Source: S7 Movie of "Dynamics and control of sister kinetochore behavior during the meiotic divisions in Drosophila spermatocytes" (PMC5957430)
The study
The authors film cultured Drosophila melanogaster spermatocytes and track kinetochores (KTs) in 3D to learn how chromosomes attach to the spindle and how sister KTs behave in the two meiotic divisions.

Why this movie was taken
Mnm is needed in males to hold paired homologous chromosomes together for meiosis I. This is an mnm mutant spermatocyte in meiosis I, starting in early prometaphase. Green is Cid-EGFP (centromeres); magenta is His2Av-mRFP (chromatin). Spots mark tracked KTs by chromosome: X bright red, Y light red, 2 bright and light yellow, 3 bright and light blue, 4 bright and light green; telling 2 from 3 is tentative. A KT normally has one spot; two are used if its sisters are clearly resolved for more than three frames. Comet tails show recent paths, coloured by speed from slow (blue) to fast (red). Y and 4 KTs are not all within the imaged volume at first. Single panel, maximum projection of 34 sections 300 nm apart, deconvolved, every 10 s; clock 0:00:00 to 1:07:20 (h:min:s). Scale bar 3 µm.

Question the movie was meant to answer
How do KTs and their chromosomes move, and how do sister KTs behave, during meiosis I without mnm?

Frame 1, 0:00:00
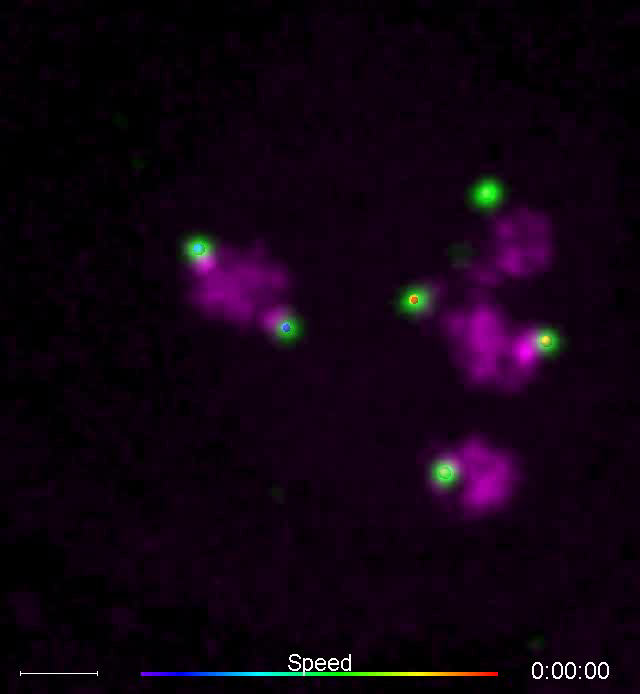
This spermatocyte is entering meiosis I with eight large or small chromosomes, four homologous pairs including X and Y, each carrying two sister chromatids. Cid-EGFP marks the centromeres on which kinetochores assemble, and His2Av-mRFP marks chromatin; the spindle microtubules that move them are unlabelled. Drosophila males make no crossovers, so conjunction proteins including MNM hold homologs together. In normal meiosis I, the two sister kinetochores of each homolog act as one unit, and the homologs' units attach to opposite poles. Pulling against the linkage creates tension that stabilises these attachments. Without mnm, unpaired univalents should lack that partner, so the experiment asks whether they keep moving, settle at one pole, or split their sister kinetochores to attach to both.

Now, in early prometaphase, the chromosomes are still scattered as separate condensed masses, with no common alignment. The two kinetochores assigned to chromosome 2 already lie on different masses about 6 µm apart, consistent with lost conjunction. Those assigned to chromosome 3 flank one mass, which could be homologs still close together or merely overlapping in projection. Each visible centromere is a single compact focus, so sisters are unresolved. Missing Y or 4 kinetochores may simply lie outside the imaged volume.

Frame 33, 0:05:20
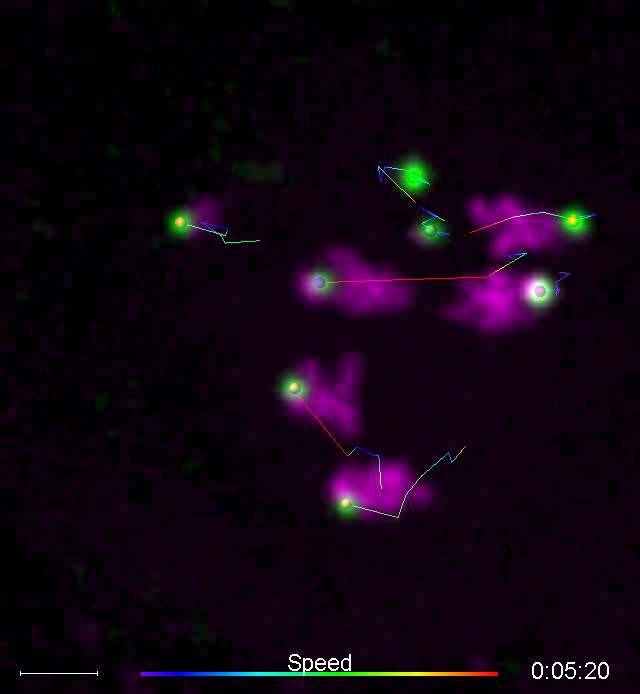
The spindle appears to be taking hold of the chromosomes. For about two minutes the kinetochores mostly drifted, and the two assigned to chromosome 3 stayed on opposite sides of one mass. At 0:02:40 that mass came apart: one kinetochore ran almost 6 µm between consecutive images with chromatin behind it, leaving the other with the rest. If the assignment is right, a weakly paired or entangled homolog pair split as soon as it was pulled, as reported for bivalents still intact when the nucleus breaks down in mnm mutants (PMC6538143).

The univalents then travelled independently. Chromosomes gathered to one side and dispersed, and one chromosome 2 swung around the cell to lie beside its homolog near 0:04:50 before they parted again. The latest jump carries a chromosome 3 kinetochore about 6.5 µm between two images, leaving the homologs about 8.5 µm apart. Chromatin trails several leading kinetochores, so force probably acts there; the speed suggests motor transport, perhaps by dynein along microtubules. Fast runs are also normal in early prometaphase (PMC6538143). Each visible centromere remains one focus.

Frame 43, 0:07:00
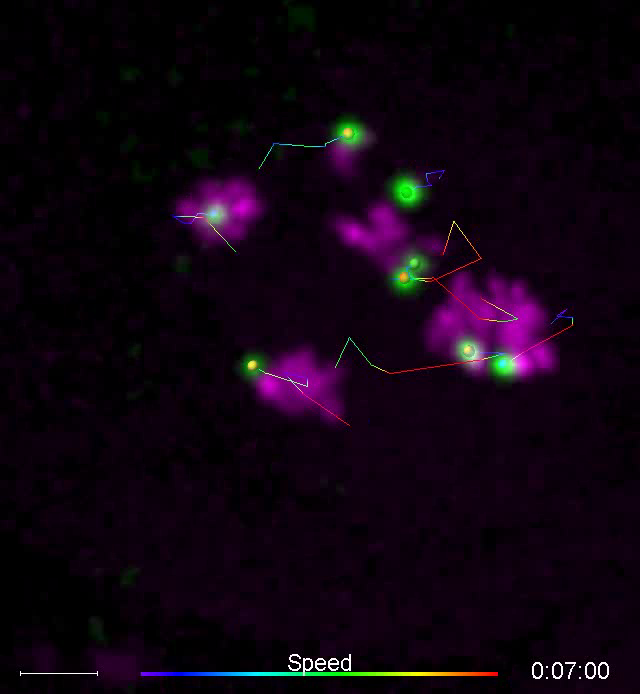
Spindle forces are still relocating the univalents without settling them. The two lower chromosomes, both chromosome 2, drew together until their masses lay side by side at about 0:06:10, then parted: one kinetochore returned outward with chromatin trailing, while the other crossed the cell, including about 3.4 µm between two consecutive images. This transient meeting shows no lasting linkage. Reversals probably reflect kinetochores losing one microtubule contact and capturing another, as expected when no homolog supplies opposing tension, though tension and microtubules are not visible here.

Activity differs between chromosomes. One chromosome 4 kinetochore barely shifted while the other zigzagged rapidly, and the right-hand chromosome 3 kinetochore lingered before jumping late. The chromosome 3 kinetochores are now more than 12 µm apart in projection, strengthening the case for independence if the assignment is right. The close kinetochore pairs near the right belong to different tracked chromosomes that have converged, so they are not evidence of sister splitting.

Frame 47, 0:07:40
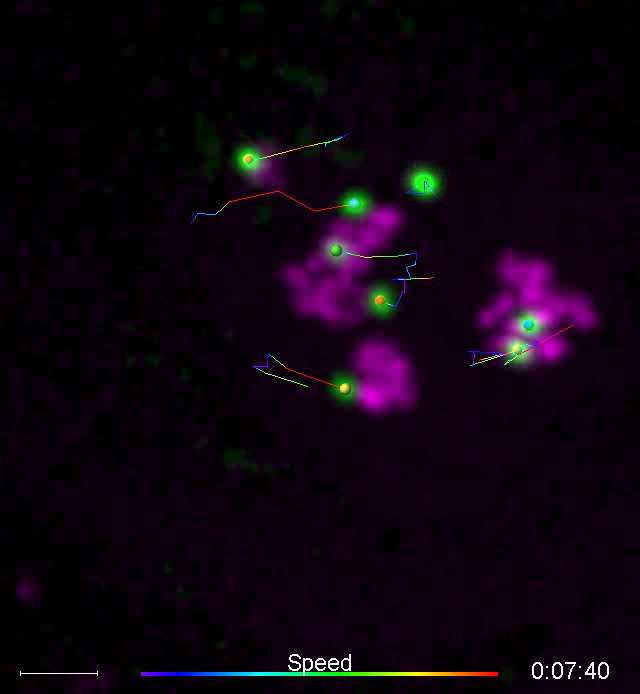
The univalents are still changing course independently, and several that were slow at first have just made large jumps. The left chromosome 3 kinetochore crossed about 5 µm inward between 0:07:20 and 0:07:40, bringing its chromatin beside the central mass. A probable sex-chromosome kinetochore above it moved about 4 µm outward, while one chromosome 4 kinetochore barely shifted. Such opposing, staggered moves fit separate, short-lived microtubule contacts better than a force on the whole set.

The lower-left chromosome 2 paused, then moved back inward about 3 µm with its chromatin ahead and its kinetochore behind, so kinetochore pulling does not explain every move. Its kinetochore may have lost grip while forces on the arms moved the chromosome, though this could also be a snapshot of a turn.

The chromosome 3 kinetochores closed to about 8 µm, but on separate masses, so this is not re-pairing. On the right, chromosomes 2 and 3 partly separated, then overlapped again, suggesting no firm link. Every centromere remains a single focus.

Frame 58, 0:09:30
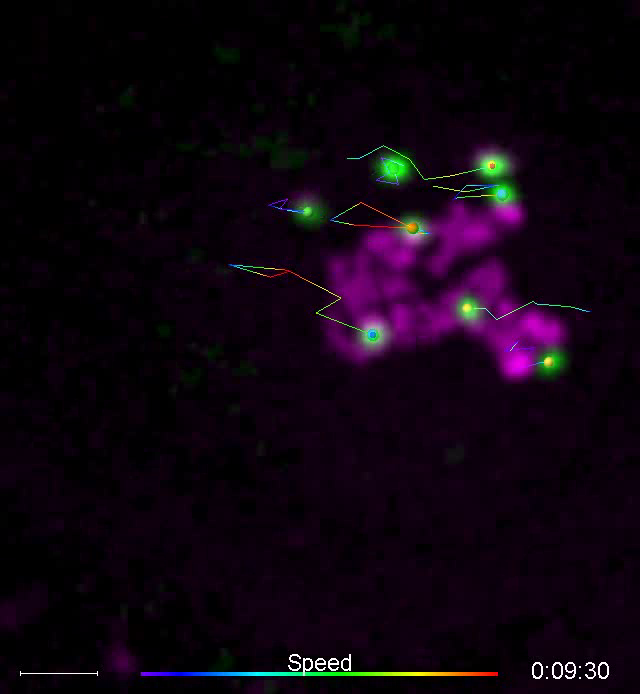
The univalents are still being carried from side to side, with no stable pole assignment. The right-hand chromosome 3 crossed almost 12 µm by 0:08:50, including almost 7 µm in about 20 s. Its kinetochore led, then reversed inward with chromatin behind, as if pulled first one way and then the other. The other chromosome 3 kinetochore moved in the opposite direction, so the two swapped sides. That suggests each kinetochore can release and recapture microtubules, probably because no homolog supplies lasting opposing tension.

The lower-left chromosome 2 kept moving inward to join the other chromosome 2, with its chromatin still ahead at 0:08:00. This weakens my turn-snapshot explanation and favours force on the arms. The chromosome 2 kinetochores came within about 2 µm, then separated to nearly 4 µm, so proximity alone does not show re-pairing.

One probable sex-chromosome kinetochore moved steadily across the cell, passing a nearly stationary chromosome 4 without linking. The large masses now crowd together, but their kinetochores remain scattered single foci, giving no evidence of sister splitting.

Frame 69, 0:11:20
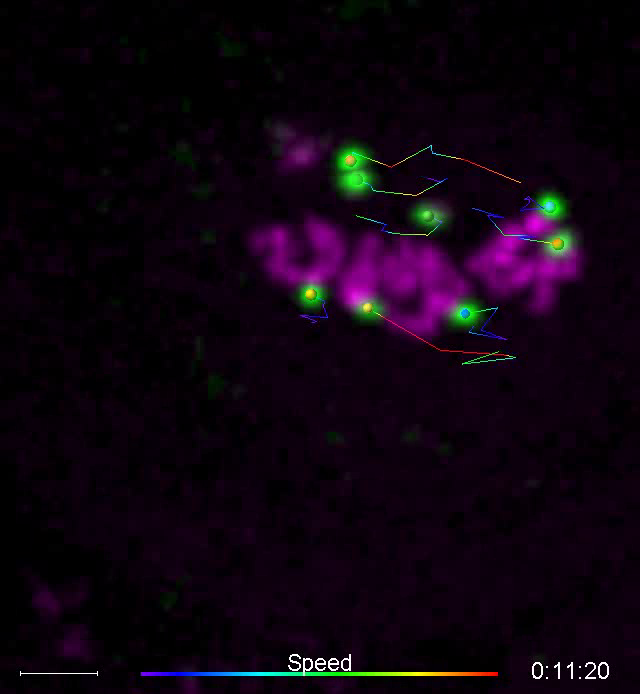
The spindle is still redistributing the univalents, now mostly back and forth along one direction, probably the spindle axis. One chromosome 2 kinetochore crossed about 6 µm by 0:10:10, passing a chromosome 3 kinetochore heading the opposite way, then stayed near that side. Its homolog lingered behind, reversing over short distances, until it made the same crossing after 0:10:40, covering about 5 µm in 20 s. The chromosome 2 kinetochores now lie about 2 µm apart on the same side. Because they arrived separately, they probably made similar attachments rather than re-paired, and without a linkage no tension would flag this as an error.

The two sex-chromosome kinetochores instead moved to opposite sides, and the chromosome 4 kinetochores, one of them previously almost still, passed each other. Opposite placement therefore also arises without conjunction, probably by chance. The right-hand chromosome 3 kinetochore hardly moved after 0:09:50, so a univalent can hold position for a while. Sisters remain unresolved.

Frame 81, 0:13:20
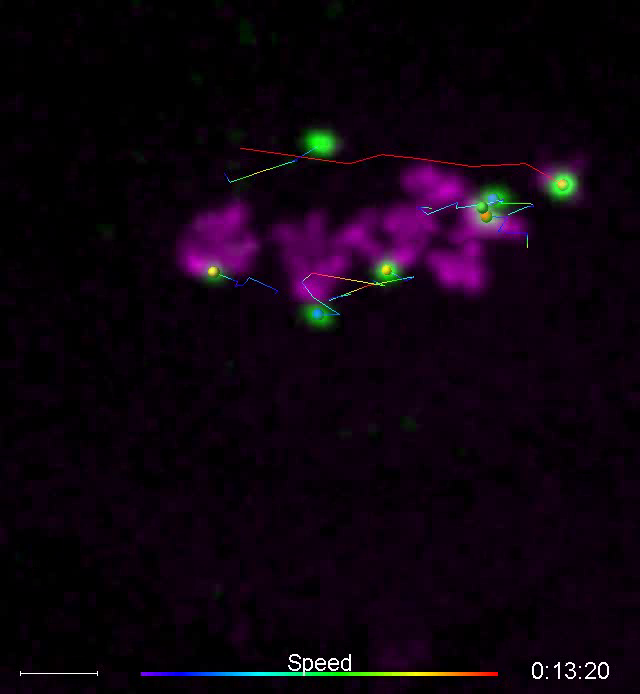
The spindle is undoing the placements it had just produced, so neither shared nor opposite sides is a stable state for these univalents. The probable sex-chromosome kinetochore at upper left first moved about 6 µm farther out alongside a chromosome 4 kinetochore. It then reversed and crossed almost 14 µm between 0:12:00 and 0:13:20, with long fast runs, while chromosome 4 followed only partway. Both sex chromosomes are now toward the same side. The little chromatin visible beside the crossing kinetochore lay mostly ahead of it, so forces on the arms may have contributed, although part of that chromosome may lie outside the volume.

The chromosome 2 kinetochores apparently exchanged order and parted from about 2 to 7 µm, so the similar attachments I inferred were, at most, brief. Chromosome 3 on the right, previously steady, swung about 5 µm inward and partly back. It now overlaps a chromosome 4 and a sex-chromosome kinetochore, a convergence of different chromosomes rather than sister splitting. No centromere has clearly resolved into two.

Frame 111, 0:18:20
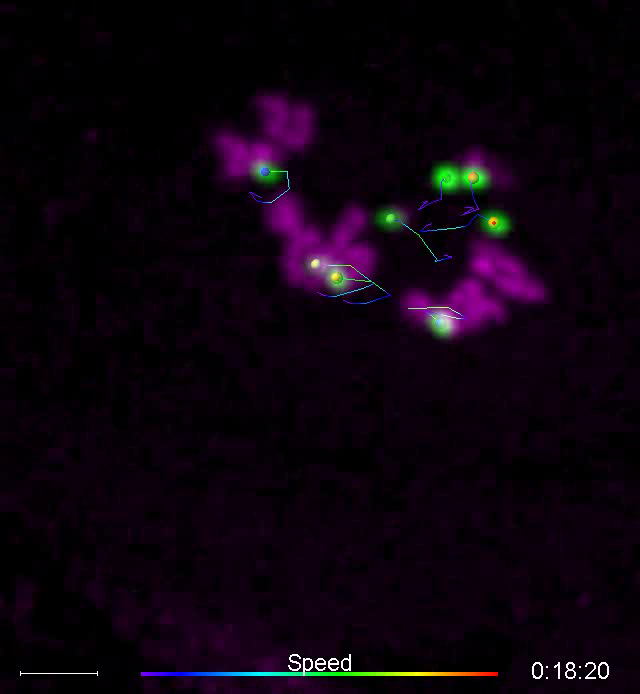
The univalents keep releasing one side of the spindle and engaging the other, and no arrangement has become permanent. Between 0:15:50 and 0:16:40 the chromosome 3 kinetochores swapped sides again: the upper one ran about 7.5 µm leftward while the lower crossed about 4.5 µm the opposite way. They end about 9 µm apart, showing that separation alone does not lock their positions.

The chromosome 2 kinetochores first occupied opposite sides, then converged after 0:16:40. They now sit about 1 µm apart over shared chromatin, with nearly parallel recent paths. They arrived separately, so they are homologs coming together rather than sisters splitting. Similar microtubule attachments or entangled arms could explain this, though several other kinetochores also shifted upward, so part of the shared motion may be spindle or cell displacement.

The sex chromosomes and one chromosome 4 gathered on the right, that chromosome 4 by slow drift rather than jumps, while the other chromosome 4 travelled inward. Sister kinetochores still appear unresolved.

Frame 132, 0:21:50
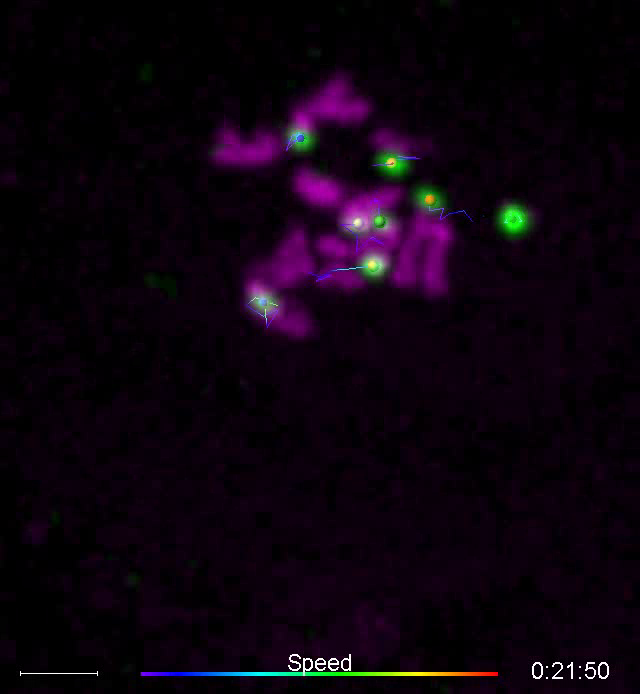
The spindle has again separated homologs that had come together. By 0:19:30 one chromosome 2 kinetochore had run almost 6 µm away from the other, so their brief parallel travel was not stable re-pairing. It then drifted back and its homolog later followed inward, leaving them about 2 µm apart.

The lower chromosome 3 crossed about 7 µm leftward between 0:19:00 and 0:21:20. At 0:20:40 its kinetochore led with chromatin trailing, as expected for pulling there. Both chromosome 3 homologs now lie toward the same side, while the upper one has moved little. Most other movements were slower: both sex chromosomes shifted inward, leaving one chromosome 4 alone on the right.

Two parallel rods of chromatin hang below one sex-chromosome kinetochore, probably the sister arms of the acrocentric X. The arms look resolved, yet the centromere remains one focus, so sister cohesion probably persists there. The adjacent chromosome 2 and 4 kinetochores are different chromosomes, not split sisters.

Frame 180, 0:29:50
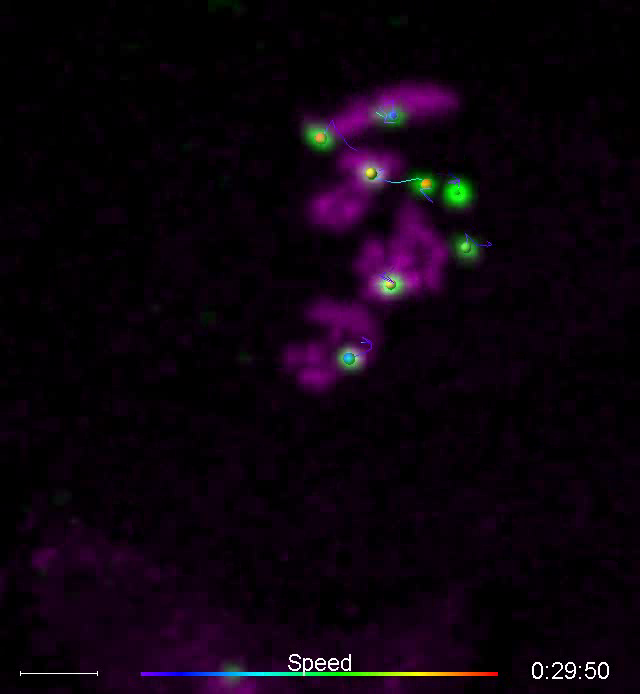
The univalents are shifting from long excursions to smaller movements, and their kinetochores are collecting in a looser band across the probable spindle axis. Their spread along that axis has narrowed from about 10 to 6 µm. A few fast moves remained: lower chromosome 3 jumped about 2.6 µm outward at the start, and a sex-chromosome kinetochore shot about 4 µm outward beside chromosome 4 by 0:23:10. That one returned by 0:24:30, then drifted slowly to the opposite side. Both chromosome 3 kinetochores moved inward along the axis yet lie more than 9 µm apart across it, so this band forms without homolog pairing.

Pulls toward both poles are probably becoming more balanced, perhaps because some univalents' kinetochores hold microtubules from both. Upper chromosome 3 fits this: its kinetochore sits mid-chromosome between spread arms, and its Cid-EGFP focus looks slightly elongated along the axis, though sisters are not clearly resolved. Forces on the arms or spindle rotation could also contribute.

Positions are not fixed: the chromosome 4 kinetochores exchanged order, and one chromosome 2 kinetochore recently left a sex-chromosome and chromosome 4 cluster.

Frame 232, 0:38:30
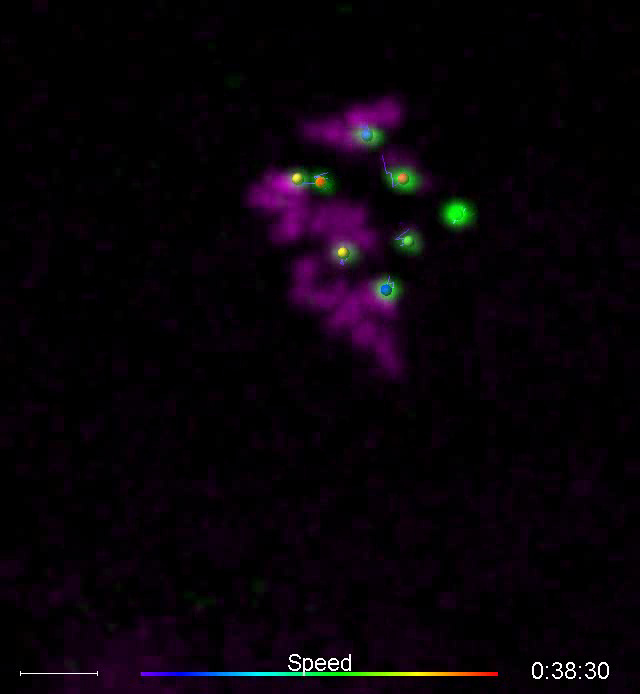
The univalents are staying in the narrowed band with small adjustments, so the forces on most of them now seem closer to balanced. Over almost nine minutes no kinetochore ends more than about 4 µm from where it began, and most sampled tracks are slow. The band is also more compact across the axis, partly because lower chromosome 3 moved about 3 µm inward. Positions can still change: the sex-chromosome kinetochores traded sides, passing near 0:34:10, and one joined a chromosome 2 kinetochore. That close pair is two different chromosomes, not split sisters.

Upper chromosome 3 now gives better evidence for attachment to both poles. Its kinetochore moved only about 1 µm, with arms extending both ways, and its Cid-EGFP focus looked stretched along the axis by about half a micrometre at 0:32:40 and again at 0:37:00. Its sisters are probably being pulled apart intermittently, although they never clearly resolve for long. One chromosome 4 stays outermost, perhaps held mainly by one pole.

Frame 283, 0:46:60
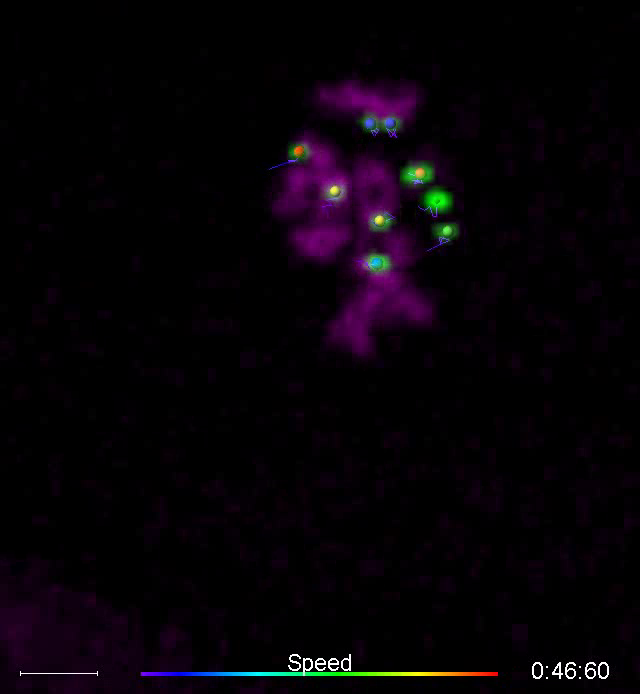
The sisters of upper chromosome 3 have now come apart enough to be seen as two kinetochores, the first clear sister separation in this cell. Its Cid-EGFP focus was still stretched up to 0:42:40, then resolved into two by 0:44:10. They remain about 0.8 µm apart along the probable spindle axis, with slow tracks and arms extending both ways. This supports my inference that opposite poles are pulling on sisters that normally act as one unit in meiosis I. Those pulls can supply the stabilising tension a missing homolog cannot, while cohesion probably still joins the sisters.

Lower chromosome 3 may be following: its kinetochore holds a central position with arms splayed behind, and its focus is sometimes widened, though unresolved.

The chromosome 2 kinetochores have moved centrally, to about 2 µm apart, each still one focus. One sex-chromosome kinetochore has moved to the outer left, while the other and both chromosome 4 kinetochores lie right, perhaps still held mainly by single poles.

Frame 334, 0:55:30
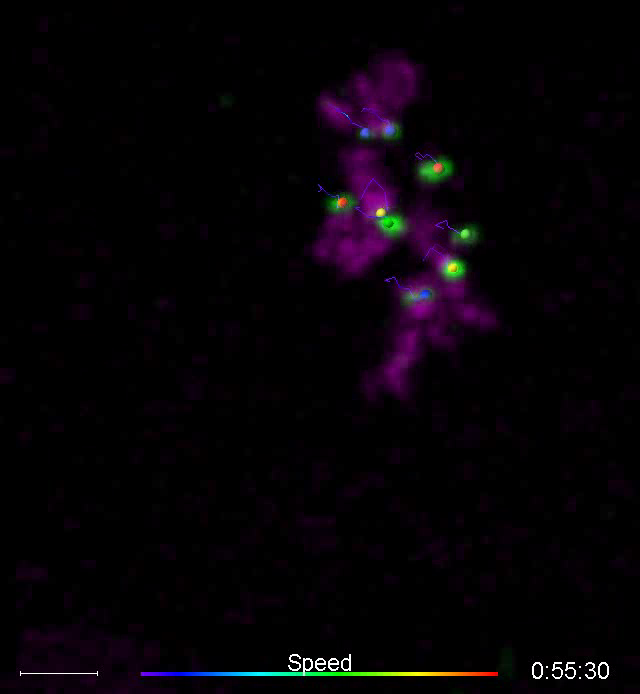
More univalents now seem to be pulled toward both poles, as expected if sister kinetochores are taking the place of the missing homolog. The upper chromosome 3 sisters stay resolved throughout, about 0.6–1.1 µm apart along the spindle axis and moving together, so the split is lasting while cohesion probably still links them. The gap breathes between those limits rather than growing steadily. The lower chromosome 3 focus is elongated along the axis most of the time, more strongly after about 0:51. Both sex-chromosome foci also look stretched along the axis at several times, although neither clearly resolves into two.

The left sex-chromosome kinetochore moved inward about 1.7 µm along the axis, and one chromosome 4 moved about 2 µm from the right side to the centre, so my idea that single poles mainly held these two now looks weaker. Many recent tracks run parallel, and the lower group shifted furthest, probably from spindle drift or tilting rather than separate reattachments. The chromosome 2 kinetochores spread to about 3.6 µm apart, with their foci still single. Chromatin remains gathered, with no anaphase separation yet.

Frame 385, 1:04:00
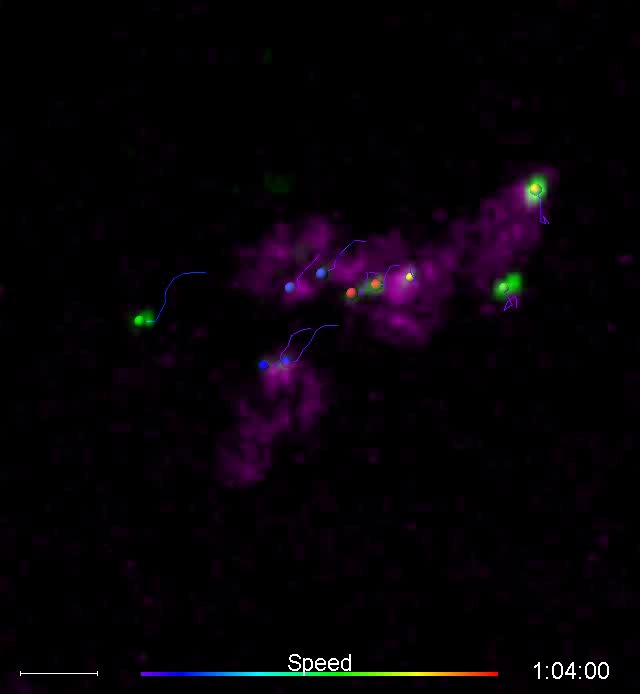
This spermatocyte is probably entering anaphase I, and univalents held by one pole are parting from those held by both. Before that, by 0:58:20, sisters resolved on lower chromosome 3, one chromosome 2 and Y, mostly about 1 µm apart along the axis, supporting a spread of two-pole attachment.

From about 1:00, the other chromosome 2 and one chromosome 4 pulled away rightward as single foci, with chromosome 2's chromatin trailing its kinetochore. The other chromosome 4 left the centre the opposite way by 1:01:20, so its homologs ended about 14 µm apart, apparently by chance rather than by pairing.

The split-sister univalents stay behind. Upper chromosome 3's sisters stretched to about 2.5 µm at 1:01:50, then closed to about 1.3 µm; lower chromosome 3's went from about 1.3 to 0.8 µm, and chromosome 2's merged into one spot by 1:03:10. A link therefore persists, probably centromeric cohesion protected during meiosis I. Shared slow paths suggest drift of the lagging group.

X ran outward on the left by 0:59:50 and was lost after 1:00:10, while a strip of chromatin slid out on the same side and faded. X probably left the imaged volume there, but its destination is not seen.

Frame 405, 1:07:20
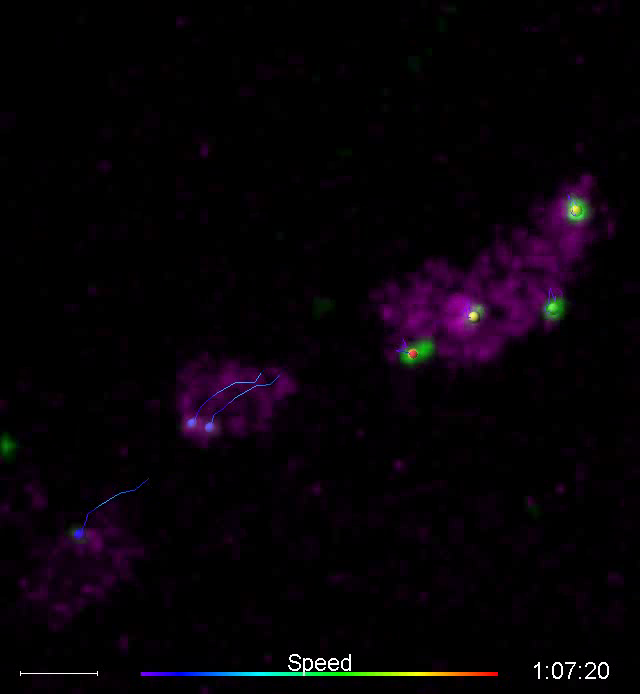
Anaphase is now dividing the lagging group without separating sisters. Both chromosome 3 homologs move left while both chromosome 2 homologs, Y and one chromosome 4 stay right, probably giving missegregation of 2 and 3. The gap between Y and upper chromosome 3 widens from about 1.4 to 8 µm, so staying behind was only temporary.

The sister pairs close up as this happens. Upper chromosome 3's go from about 1.3 to 0.7 µm, while those of lower chromosome 3 and Y merge into single tracked spots by 1:05:40, although Y's focus stays elongated. Opposing pull has probably weakened or been lost on one side, letting surviving centromeric cohesion draw sisters together.

Upper chromosome 3's kinetochores lead its chromatin, as expected for poleward pulling. Lower chromosome 3's does not, and it jumps in parallel with left chromosome 4 by 1:05:40. Spindle elongation probably contributes: if the left-edge Cid-EGFP focus is that chromosome 4, its homologs are now about 22 µm apart. X's fate remains unknown.

